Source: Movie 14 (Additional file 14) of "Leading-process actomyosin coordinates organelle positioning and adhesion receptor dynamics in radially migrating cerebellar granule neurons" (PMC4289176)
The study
The authors culture cerebellar granule neurons from postnatal day 7 C57BL6 mice with a few glia, introduce fluorescent probes by nucleofection, film neurons migrating along glial fibres by spinning-disk confocal microscopy, and examine organelles, adhesions and the actomyosin cytoskeleton.

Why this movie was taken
It is part of the basic description of the primary cilium in migrating neurons; no drug treatment is mentioned. The neuron expresses Arl13b-KO2 (red), which labels the primary cilium, and EGFP-Lifeact (green), which reports F-actin, described by the authors as dynamic F-actin. Overlap of red and green appears yellow. Single panel, 7 frames, 3 min apart, about 18 min in total; the printed clock (hours:minutes:seconds) runs from 00:06:23 to 00:24:26. Z-stacks were 10 µm deep with 13 sections; how they were projected is not stated. Scale bar 10 µm. The frames do not label the soma, the leading process or the direction of migration.

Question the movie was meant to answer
Where is the primary cilium in the neuron over time, and how does its position relate to the distribution of F-actin?

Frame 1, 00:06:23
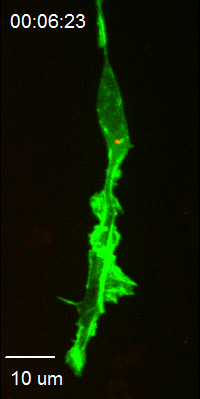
A migrating cerebellar granule neuron must coordinate a long process that grips its substrate with a soma that has to be carried along behind it. In other work on these cells, the centrosome moves first into the proximal leading process and the nucleus follows, with actomyosin in the leading process helping to draw both forward [PMC5331215]. A primary cilium grows from the mother centriole, so Arl13b-KO2, which marks the ciliary membrane, also hints at where the centrosome is. EGFP-Lifeact reports F-actin, and the movie tests whether the cilium keeps a fixed place relative to it.

The neuron is now strongly polarized. Its spindle-shaped soma, roughly 18 µm long, tapers into a thin process at one end and a thick process about 45 µm long at the other. The thick one is probably the leading process: F-actin fills its ruffles, a fan-shaped side protrusion, a slender filopodium and a compact tip, with dense cables along its shaft. The thin process is not empty, because a dense F-actin segment lies a few micrometres behind the soma. The soma itself holds much less F-actin, mostly in cortical patches. The single short cilium sits close to the midline at the soma's end facing the thick process, just behind the actin-rich region and probably in front of the unlabelled nucleus. Because this is likely a projection, its depth is unknown. One frame cannot show whether the soma is moving, and any glial fibre is unlabelled.

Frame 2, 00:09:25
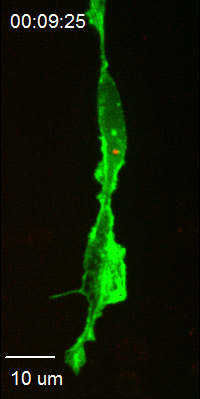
The neuron is pushing its cilium and the front of its soma into the thick process, which strengthens the case that this is the leading process. The cilium has advanced about 2 µm in three minutes and the soma's front shoulder has moved forward too, but the rear of the soma has moved less than about 1 µm and the process tip has barely moved, so this is not whole-field drift. The basal body is probably leading while the rear is held, as in the first stroke described for these neurons, where the centrosome moves before the nucleus [PMC5331215]. The cilium stays in the soma's front part, near the midline.

F-actin has reorganized much faster than the cilium has changed place. The proximal ruffles have largely gone, leaving a narrow neck, while the side fan has become a broad, dense lamella. Cortical F-actin now lines the front flank of the soma beside the cilium, but no actin concentration tracks the cilium itself. F-actin has also thickened at the soma's rear taper, and a lamella has spread from the trailing process farther back. Actomyosin in the proximal process may be pulling the cilium and soma front forward; neither myosin nor adhesions are labelled.

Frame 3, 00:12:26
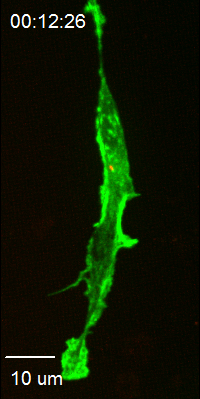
The neuron has opened up the neck ahead of its soma, and soma and proximal process now form one continuous broad spindle. The former constriction, only about 2 µm wide, is now several micrometres across and flanked on both sides by thick cortical F-actin. Cytoplasm has probably flowed forward into it, although the soma's front edge is now hard to define and the nucleus is unlabelled.

The cilium has advanced a further 3 µm or so, and the rear of the soma, which hardly moved in the previous step, has now advanced about as far. Cilium and cell body are therefore moving together as the neck opens, whether drawn from the front or pushed from behind. The cilium has also drifted about 1 µm off the midline towards one flank. It still lies behind the densest proximal F-actin, with no actin focus of its own.

Farther forward, the broad side lamella has collapsed to a spike while the tip has spread into an actin-rich fan, so protrusion has shifted to the tip. F-actin streaks have also appeared in the soma behind the cilium; whether they are contractile is unknown.

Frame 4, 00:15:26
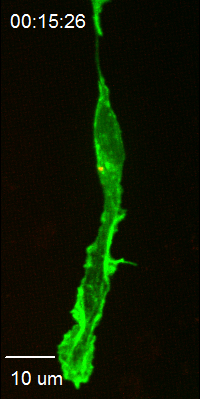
The neuron has redrawn the boundary between soma and leading process: the soma is again a smooth, compact spindle that narrows ahead of the cilium. The broad continuity seen three minutes ago was therefore transient. Cytoplasm may have moved on into the distal process, where the thin link behind the tip has widened.

The cilium has paused along the migration axis, and the rear of the soma has crept forward only about 1 µm. The cilium has shifted about 2 µm sideways and now lies on the soma's front flank, but more than half of that shift is shared by the cell outline at that level; relative to the midline it has moved only about 1 µm farther in the direction it was already drifting. Rotation of the soma could look the same. The cilium now overlaps cortical F-actin, but in a projection this need not mean contact.

F-actin has shifted rearward within the cell body: it has thinned along the soma's front flanks, while bright strands have gathered where the soma tapers into the trailing process. This could be a contractile rear or a collapsing one; myosin is unlabelled. In the leading process one dense cable remains, the long filopodium has gone, a thin one projects from the opposite side, and the actin-rich tip has advanced about 2 µm, so the leading end keeps extending while the cilium pauses.

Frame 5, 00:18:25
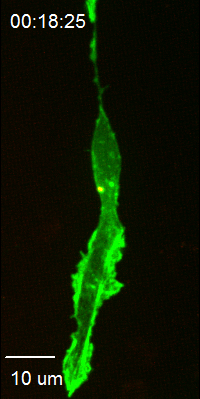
The neuron has resumed soma movement, with cilium and cell body now advancing almost as a unit. The cilium and the rear flanks of the soma have each moved about 4 µm in three minutes, the fastest step so far, and the narrow end of the rear taper has moved even farther, about 6 µm. The F-actin strands gathered at that taper three minutes ago have gone. Their loss as the rear jumped forward fits contraction or release at the rear, but the timing alone cannot separate these. The cilium stays on the same front flank, just behind the neck.

F-actin has built up ahead of that neck: ruffles now cover both sides of a widened process, and the thin side filopodium has given way to a broad lamella. Meanwhile the soma remains actin-poor, and the tip has narrowed to a point while advancing only 1 to 2 µm. Traction from the process is therefore equally compatible with the movement. A compact Lifeact spot now coincides with the cilium and stands out from its surroundings, the first clear actin focus there. Superposition is still possible in a projection, and a similar actin spot nearby lacks Arl13b.

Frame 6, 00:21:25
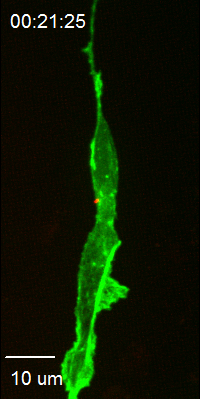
The neuron is advancing its cilium ahead of its rear again: the cilium has moved about 2.4 µm, while the rear of the soma has moved only about 1 µm. As at 00:09:25, this looks like a first stroke, with the basal body probably drawn forward before the bulk of the cell body follows. The cilium now sits beside the rear of the neck. It lies at the cell's edge, partly outside the Lifeact outline, as expected if the ciliary membrane projects from the surface; in other migrating neurons the cilium emerges before the nucleus moves [PMC9658458]. The strong overlap with F-actin has largely gone, so that overlap was not a lasting association.

Along the proximal process, the neuron has dismantled most of its ruffles within three minutes, keeping one dense F-actin cable and a single lamella on the same side. Behind, F-actin has built up along one rear flank of the soma, and a dense segment now occupies the trailing process a few micrometres behind it, closer than the F-actin there three minutes ago. This could prepare a rear contraction, or it could be the trailing process's own protrusive activity, since dense F-actin patches have been present there from the start. The leading tip has extended out of view.

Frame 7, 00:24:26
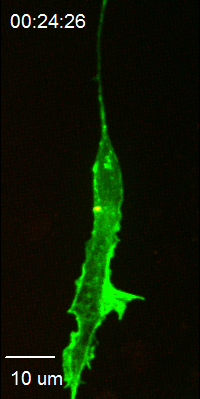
The neuron is bringing its rear forward faster than its cilium. The soma's rear has advanced about 3.5 µm and the cilium only about 1.5 µm, so the rear makes up the distance the cilium gained in the previous step: basal body and soma are coupled but do not move in lockstep. The neck has widened again and soma and proximal process merge, as at 00:12:26, probably as cytoplasm moves forward.

The dense F-actin behind the soma has cleared from the trailing process, now thin and smooth, while puncta have appeared inside the soma's rear. As at 00:18:25, F-actin behind the soma or at its rear taper was lost as the rear jumped forward. Rear contraction may have driven this catch-up, but simple retraction would look similar.

In the leading process, the side lamella has condensed into dense F-actin with two spikes, and the cable beyond it has thinned. A compact Lifeact spot again coincides with the cilium, brighter than the cortex around it, so this association is intermittent. Over the movie the cilium advanced roughly 13 µm, staying towards the soma's front, behind the main F-actin-rich region.

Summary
The migrating neuron holds out an F-actin-rich leading process, remodels it within minutes, and moves its soma into it. The cilium reports roughly where the basal body lies, and it travels with the soma. From 00:06:23 to 00:24:26, cilium and soma rear each advanced roughly 13 to 14 µm, about 0.75 µm/min, but not in lockstep. The cilium led at 00:09:25, about 2 µm against less than 1 µm for the rear. Both advanced about 3 µm by 00:12:26 as the neck opened, then the cilium paused and the rear crept by 00:15:26. Both advanced fastest, about 4 µm, by 00:18:25. The cilium led again by 00:21:25, and the rear caught up by 00:24:26. This alternation fits the two-stroke cycle known in these neurons [PMC5331215], although the nucleus is unlabelled.

Meanwhile F-actin shifted among ruffles, side lamella, shaft cable and tip. The soma generally stayed poorer in F-actin, apart from its cortex and transient internal streaks and puncta. The trailing process carried dense F-actin patches until they cleared by 00:24:26. F-actin gathered at the rear taper at 00:15:26 and behind the soma at 00:21:25, and each accumulation was gone after the rear's next large step. Known actomyosin behaviour in these neurons suggests pulling from the process, perhaps with rear contraction, but force, myosin and adhesions were not measured.

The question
The cilium stayed in the front part of the soma throughout, just behind or beside the neck and facing the leading process. It lay behind the main F-actin-rich region, near the midline at 00:06:23 and 00:09:25, about 1 µm off it at 00:12:26, then along one flank from 00:15:26 onward. Its overlap with F-actin was intermittent: it lay over cortical F-actin at 00:15:26, coincided with a compact bright Lifeact spot at 00:18:25 and 00:24:26, and largely lost the overlap at 00:21:25. No lasting actin focus accompanied it.

The movie clearly answers position along the migration axis for this one cell. It only partly answers the relation to F-actin, because probable projection cannot separate contact from superposition. Position ahead of the nucleus is inferred, and function is untested.

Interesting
1. Rear F-actin and rear movement alternated. F-actin was conspicuous at or behind the rear taper at 00:15:26 and 00:21:25, when the rear had moved only about 1 µm, and was lost as it then moved about 4 and 3.5 µm. Rear contraction may help the soma catch up with its basal body, but retraction would look similar. Confidence is moderate for the pattern, low for the mechanism. Label nucleus, centrosome and myosin II, image faster, and inhibit myosin II or dynein.

2. After drifting to one flank between 00:09:25 and 00:15:26, the cilium stayed there and partly cleared the Lifeact outline at 00:21:25, before the rear caught up. The ciliary membrane may emerge before the cell body moves, as reported in other migrating neurons [PMC9658458], or on a preferred side, or the soma may have rotated. Confidence is low. Use 3D imaging with membrane and glial labels.

3. From 00:15:26, lateral protrusions on one side stayed roughly 18 to 19 µm ahead of the cilium as both advanced. However, the distance had fallen from about 29 to 15 µm over the first three frames, and the protrusions at 00:06:23 and from 00:18:25 onward lie within about 3 µm of the same place in the field. Renewal at a set distance from the soma and reuse of one substrate site are therefore both possible. Confidence is low. Track many cells with an adhesion marker and substrate reference points.

